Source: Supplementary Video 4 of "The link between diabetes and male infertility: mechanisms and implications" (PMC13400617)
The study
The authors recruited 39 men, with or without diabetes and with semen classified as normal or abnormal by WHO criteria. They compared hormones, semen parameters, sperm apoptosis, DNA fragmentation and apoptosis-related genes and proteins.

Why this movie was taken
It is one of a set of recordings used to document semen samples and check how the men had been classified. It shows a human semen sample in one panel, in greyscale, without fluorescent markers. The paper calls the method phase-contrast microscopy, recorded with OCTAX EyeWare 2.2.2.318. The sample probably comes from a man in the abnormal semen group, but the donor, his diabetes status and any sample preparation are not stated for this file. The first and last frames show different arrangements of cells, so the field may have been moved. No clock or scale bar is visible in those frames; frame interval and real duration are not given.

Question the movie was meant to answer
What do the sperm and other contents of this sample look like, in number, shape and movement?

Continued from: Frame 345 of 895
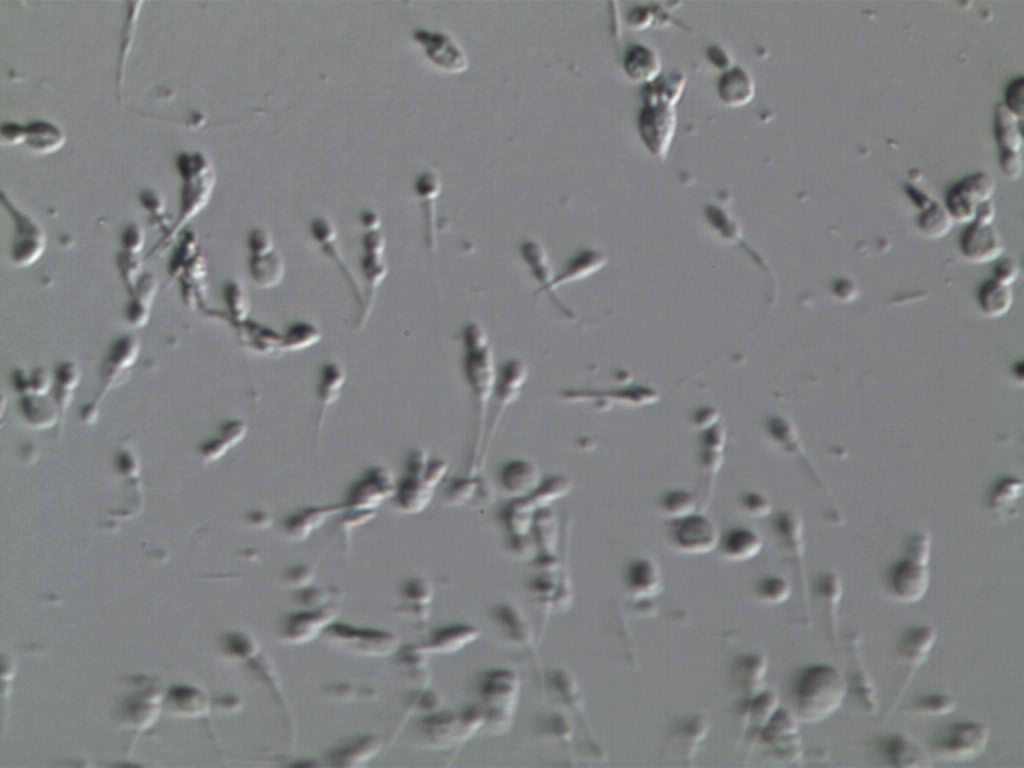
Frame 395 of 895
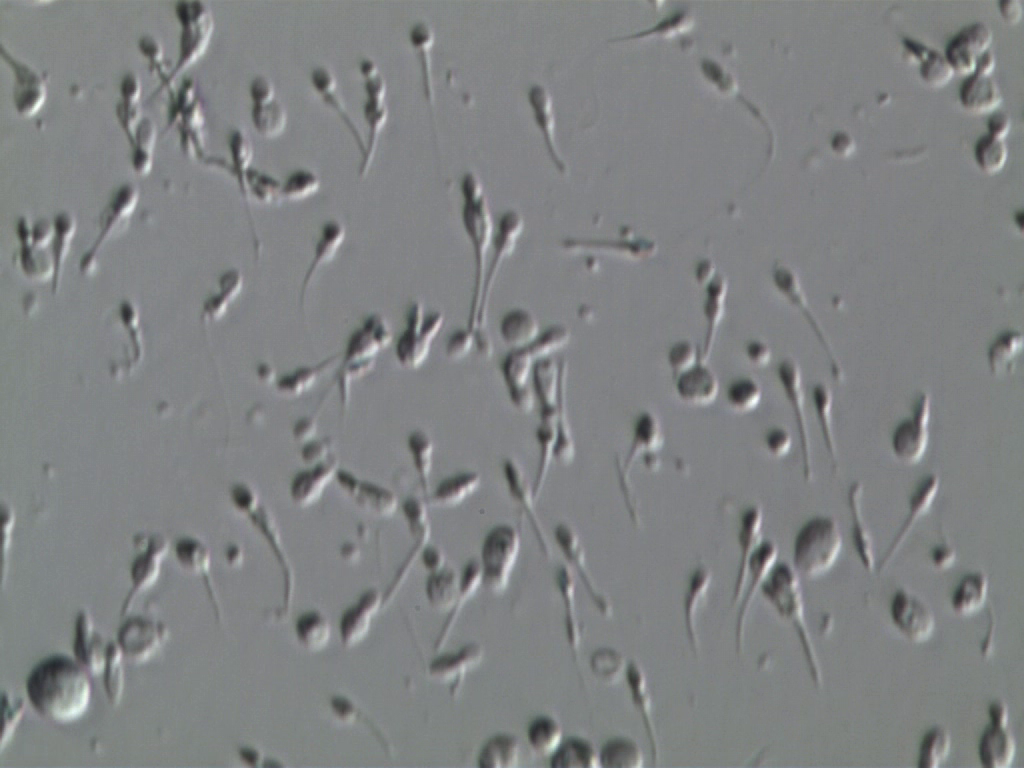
One sperm now swims progressively, the clearest travel seen so far. It starts with its tail crossing that of a motionless neighbour, then pulls away head-first by roughly five head lengths. Its body swings repeatedly between shallow and steep angles as it goes, while the neighbour stays in place. The crossing was therefore overlap, not adhesion. Sustained advance needs a coordinated flagellar beat, so this cell has working dynein, ATP and a sound enough axoneme; without a time scale its speed cannot be graded.

A second long-tailed sperm beside the round cells creeps head-first by about one head length, rocking as it draws up alongside an unmoved neighbour, which a weak beat would explain. Nearly all others keep their positions and angles, including the pair whose tails meet at a rounded body, which favours sticking there over chance overlap.

As focus improves, one pair of joined ovals reveals a long, fine flagellum. That cell is a sperm with a neck swelling, probably retained cytoplasm, rather than yeast, so some apparently tailless cells may simply have tails out of focus.

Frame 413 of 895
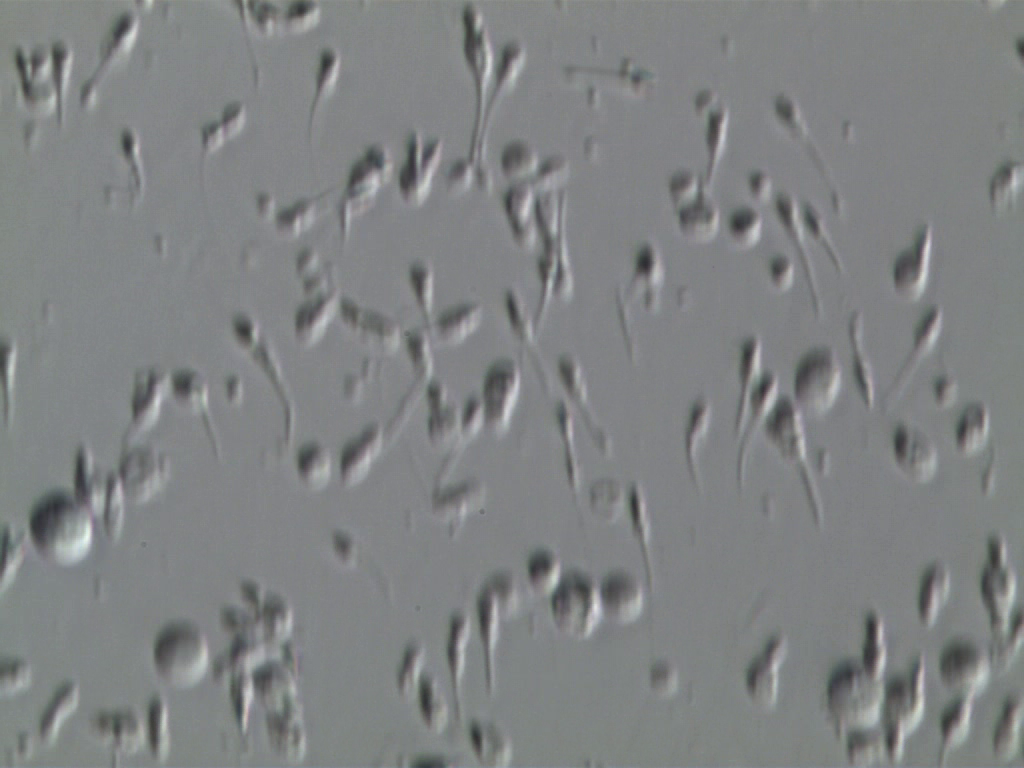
Most sperm and round cells stay fixed to one another as the operator moves the slide, consistent with settling or sticking. During the steady view between moves, even the fine granules barely shift, because the stretch is very short; that stillness adds little evidence of immotility. One slender sperm does advance: the long-tailed cell that was drawing up beside an unmoved neighbour rocks between oblique and nearly upright and gains a little under a head length more, until the two heads are almost level. Rocking with continued head-first gain makes a weak but working flagellar beat likely.

The brief sharp focus tells more about structure. A sperm with a lumpy midpiece and thick bent tail appears to have a fine filament turning sideways at its end. This may be the rest of its flagellum, sharply bent where a thickened covering stops, though a stray tail fragment could lie there.

Two round cells have knobbly or fringed outlines beside smoother spheres. They may be blebbing as they die, or be ruffled macrophages; without annexin V or caspase labelling, apoptosis remains a guess.

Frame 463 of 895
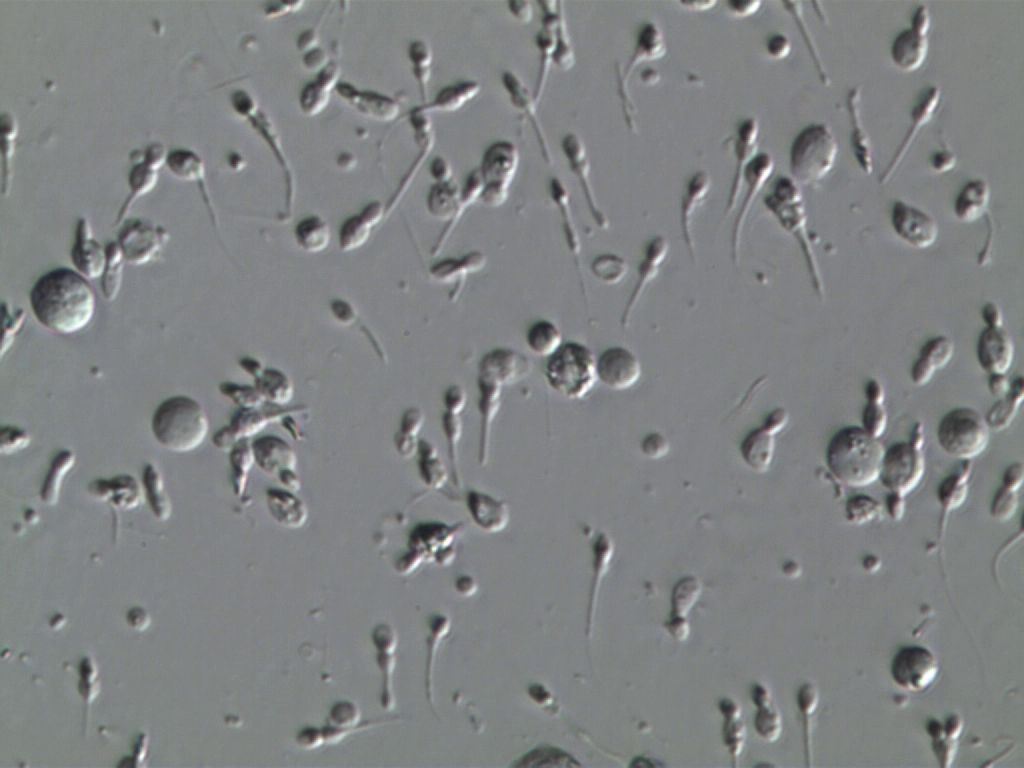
One slender sperm with a neck bulge now moves, though barely. Beside a motionless oval ring, its tail swings steadily from leaning one way, through upright, to leaning the other, and its head shifts about one head length. A weak flagellar beat probably drives this. Because the swing goes one way only, slow pivoting of a loosely tethered or drifting cell is also possible. Its turn shows that enough time passed to reveal movement, so the fixed positions of nearly all its neighbours now count as better evidence of immotility than in the last stretch. The different, creeping sperm of the last stretch goes on rocking and edges just past its neighbour's head before the field moves off it.

The clump of deformed sperm and round cells neither loosens nor recruits cells, consistent with passive sticking. In focus, one knobbly round cell proves packed with coarse, refractile granules, fitting a degenerating leukocyte or macrophage better than surface blebs alone. The oval ring could be an erythrocyte or an emptied cell membrane. Another sperm with a bulky neck trails a very long, fine flagellum, again showing that tail growth can proceed despite probable cytoplasm retention.

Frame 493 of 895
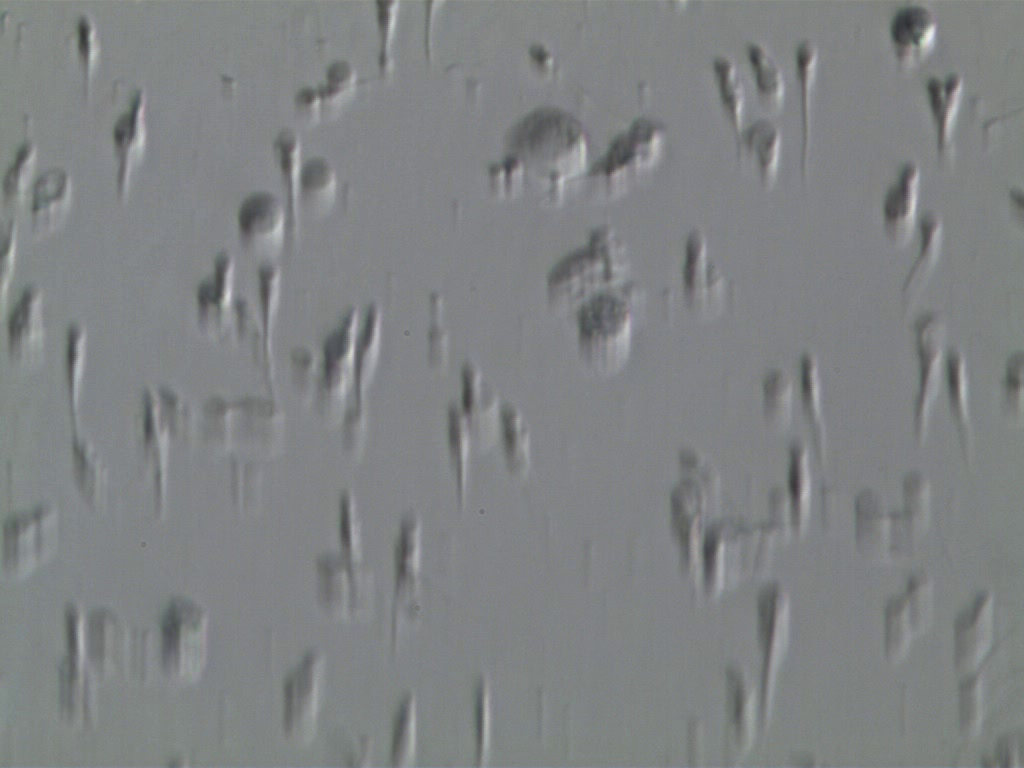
One sperm in this newly exposed area swims along its lower edge. While the view is held, it passes beneath a sperm with a looped, swollen head and advances about four head lengths, tail trailing, toward a clump of rounded cells, and cells beside its path do not shift. Directed travel past fixed neighbours needs a coordinated flagellar beat, so this cell has working dynein and ATP.

The other sperm show no measurable swimming: through refocusing their heads and tails keep their spacing and angles, and several cells carried over from the last view keep the same arrangement, which fits settling or sticking. Even a sperm with a small head and a long, smoothly curved tail stays put beside a neighbour with a swollen neck and knobbed tail, so abnormal shape alone does not explain the loss of movement. The weakly moving slender sperm has left the field, so its fate is unknown.

Sperm and larger cells meet in two clumps. A large granular cell, about three to four head lengths wide, touches a deformed cell that one sperm's fine tail also reaches. Nearby, elongated bodies are stacked against a round cell packed with coarse granules. That cell may be a macrophage binding sperm or a degenerating cell to which they stick; no uptake is visible. The final smearing is the operator moving on.

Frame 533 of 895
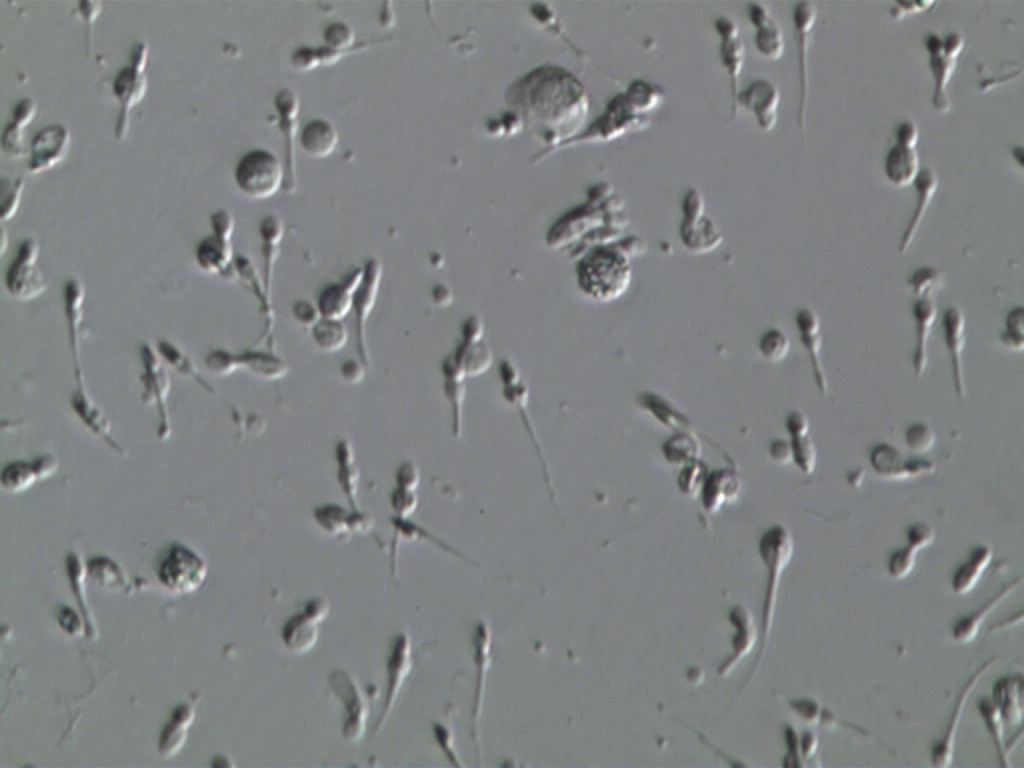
A swimming sperm reaches the clump of rounded cells and meets a second sperm there. It is probably the swimmer that was approaching along the edge of the last view. Its head enters at one side of the clump with the tail trailing outside, crosses the cells by about three head lengths, and comes to overlap a long-tailed sperm whose head had stayed still beside the clump with its tail draped across it. The overlapping bodies then rock and edge outward together, and from there I cannot say which cell does what. A working flagellum must have brought the newcomer in, since the clumped cells keep their arrangement through the final shared shift of the field. It crosses without being held, so these cells are not strongly sticky to it.

Nearly all other sperm keep their spacing and angles, while a small angular fragment tumbles and drifts, so the fluid is not gelled. The cell packed with coarse, refractile granules and the bodies stacked against it hold steady, which favours passive sticking over active engulfment, though uptake may be too slow to see.

One sperm seems to have two heads converging on a single tail. Spermatids that failed to separate could produce this, but two overlapping cells remain possible.

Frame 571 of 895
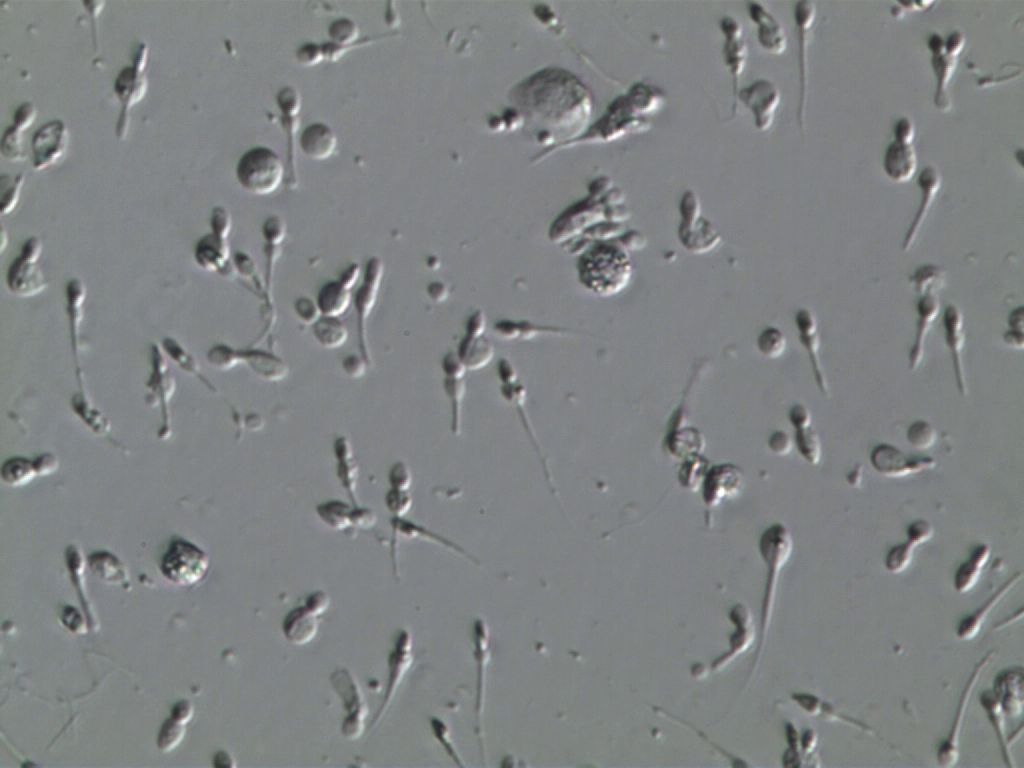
Both sperm that overlapped at the clump are alive, and they now separate. One swims off head-first by about six head lengths, advancing unevenly, its body swinging between oblique, steep and level, and ends beside a motionless malformed pair. It covers this distance despite a neck bulge, probably retained cytoplasm, so that defect does not by itself abolish dynein-driven propulsion.

The second stays at the clump. Its tail swings from pointing away past the round cells, through level, to nearly upright, while its head remains beside the same round cell. The tail is therefore free; the head is probably stuck or trapped, and the beat turns the cell instead of carrying it away. Because they overlapped, I cannot tell which of the two is the newcomer.

All other sperm, and the granular cell with its stacked bodies, keep their places, so drift cannot explain these movements. The two-headed sperm still shows both heads meeting one tail in sharper focus, making chance overlap less likely.

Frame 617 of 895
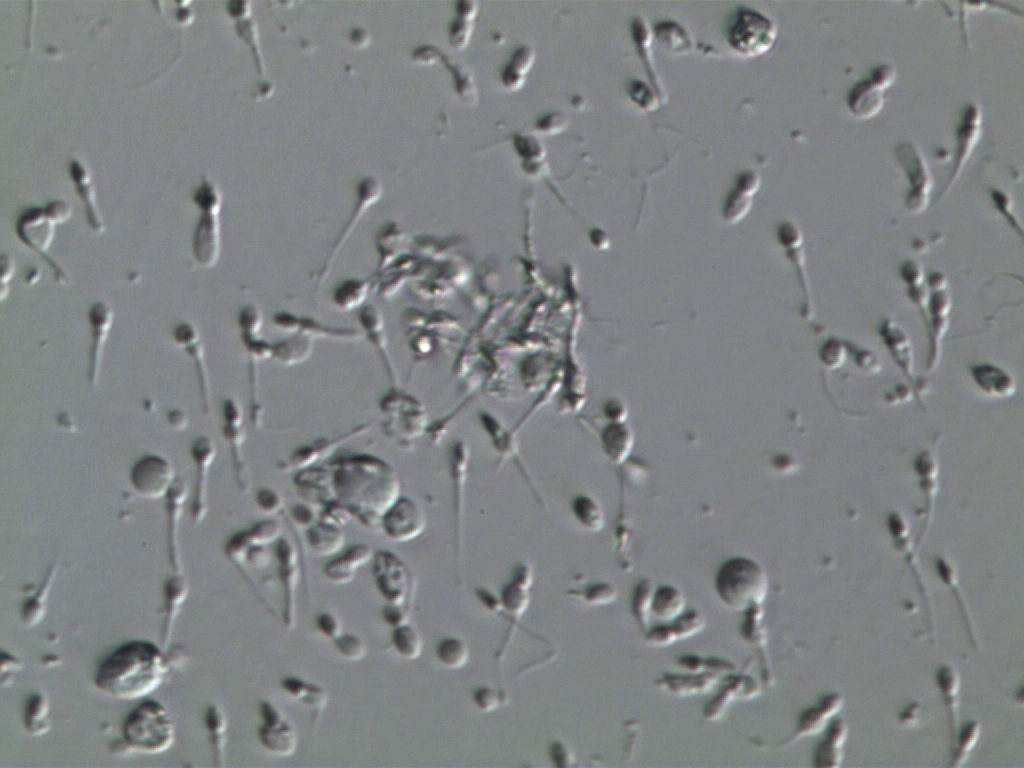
Sperm in this stretch show no measurable swimming, and many are gathered into a large aggregate. While the neighbouring area is held still, heads and tails keep their spacing and angles; the two living sperm have left the field, so their fate is unknown. A granular round cell, the sperm beside it and a tangle of very fine filaments, probably flagella detached from their heads, keep the same layout through both operator moves, which fits settling or sticking.

The sideways sweep then exposes the whole aggregate, whose edge was already in view: matted strands and granular remnants, with sperm at its border and clustered, swollen round cells nearby. Dying cells release sticky DNA and proteins, and mucus can act similarly, so this is probably nonspecific aggregation of immotile sperm and debris. Antibody-driven agglutination usually binds motile sperm to one another, which is not seen here.

One sperm stays pressed against a smooth sphere about two head lengths wide, either an adhering cell or its own grossly swollen cytoplasm.

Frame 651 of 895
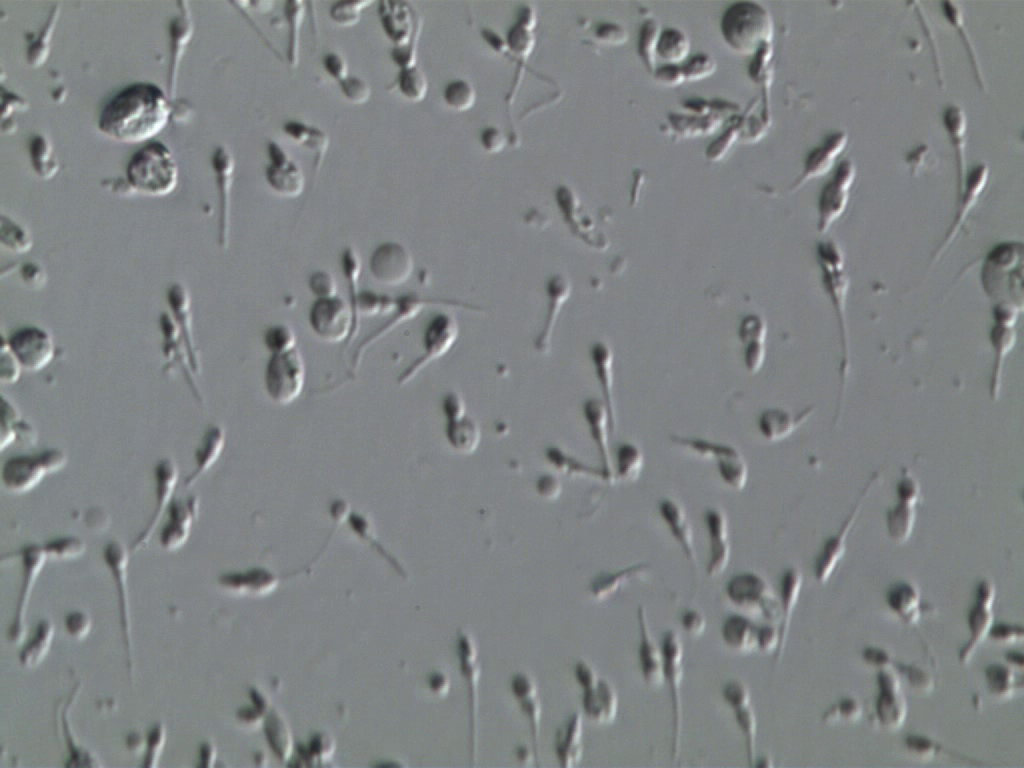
The sperm aggregate is a three-dimensional mass, not a flat patch of debris. As the focus moves, its matted strands sharpen while the surrounding sperm blur, then the reverse happens, so it probably rises from the settled layer into the fluid. Sperm and round cells at its border neither pull free nor beat visibly. This fits passive trapping of immotile cells by sticky debris or mucus, which remain indistinguishable here.

The operator then exposes an adjoining area without a comparable mass but with many bulky-necked sperm. The granular cells, the stacked bodies and the sperm pressed against a smooth sphere keep their arrangement through the move. A similar sphere with a sperm extending from it lies nearby; this recurrence makes grossly swollen, retained cytoplasm somewhat likelier than chance adhesion. Another swollen-necked sperm has a fine flagellum leading to a small round body beside a neighbour's head, possibly a coiled tip or an adhering small head. The new area has been seen too briefly to judge its motility.

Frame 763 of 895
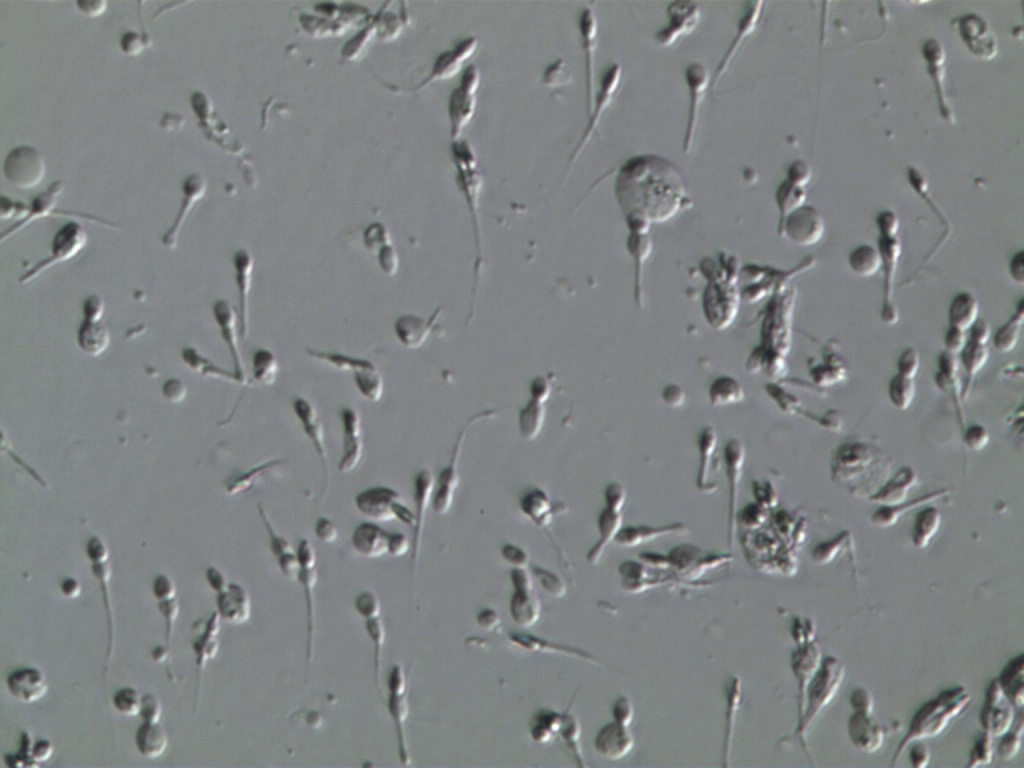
One sperm in this area is alive, which the last view was too brief to show. Beside a cluster of round cells, its body rocks between oblique, steep and flatter angles, its tail bending into a curve and straightening. Against unmoved neighbours it gains only about one head length. A weak, poorly propulsive beat is the likeliest cause, implying some working dynein and ATP. Other followable cells keep their spacing through the operator's sweep.

The newly exposed area repeats an informative form: several bulky cells carry dense, rod-like bodies crowded at one end. This recurring polarity makes conjoined elongating spermatids somewhat likelier than chance debris, although macrophages binding sperm heads remain possible. A separate, larger cell packed with coarse granules is probably degenerating or phagocytic.

Sharper focus also weakens my swollen-cytoplasm reading of the second sphere. It holds granules and a dense body, and a fine filament leaves its side away from the attached sperm, so a phagocyte or multinucleate germ cell is at least as plausible.

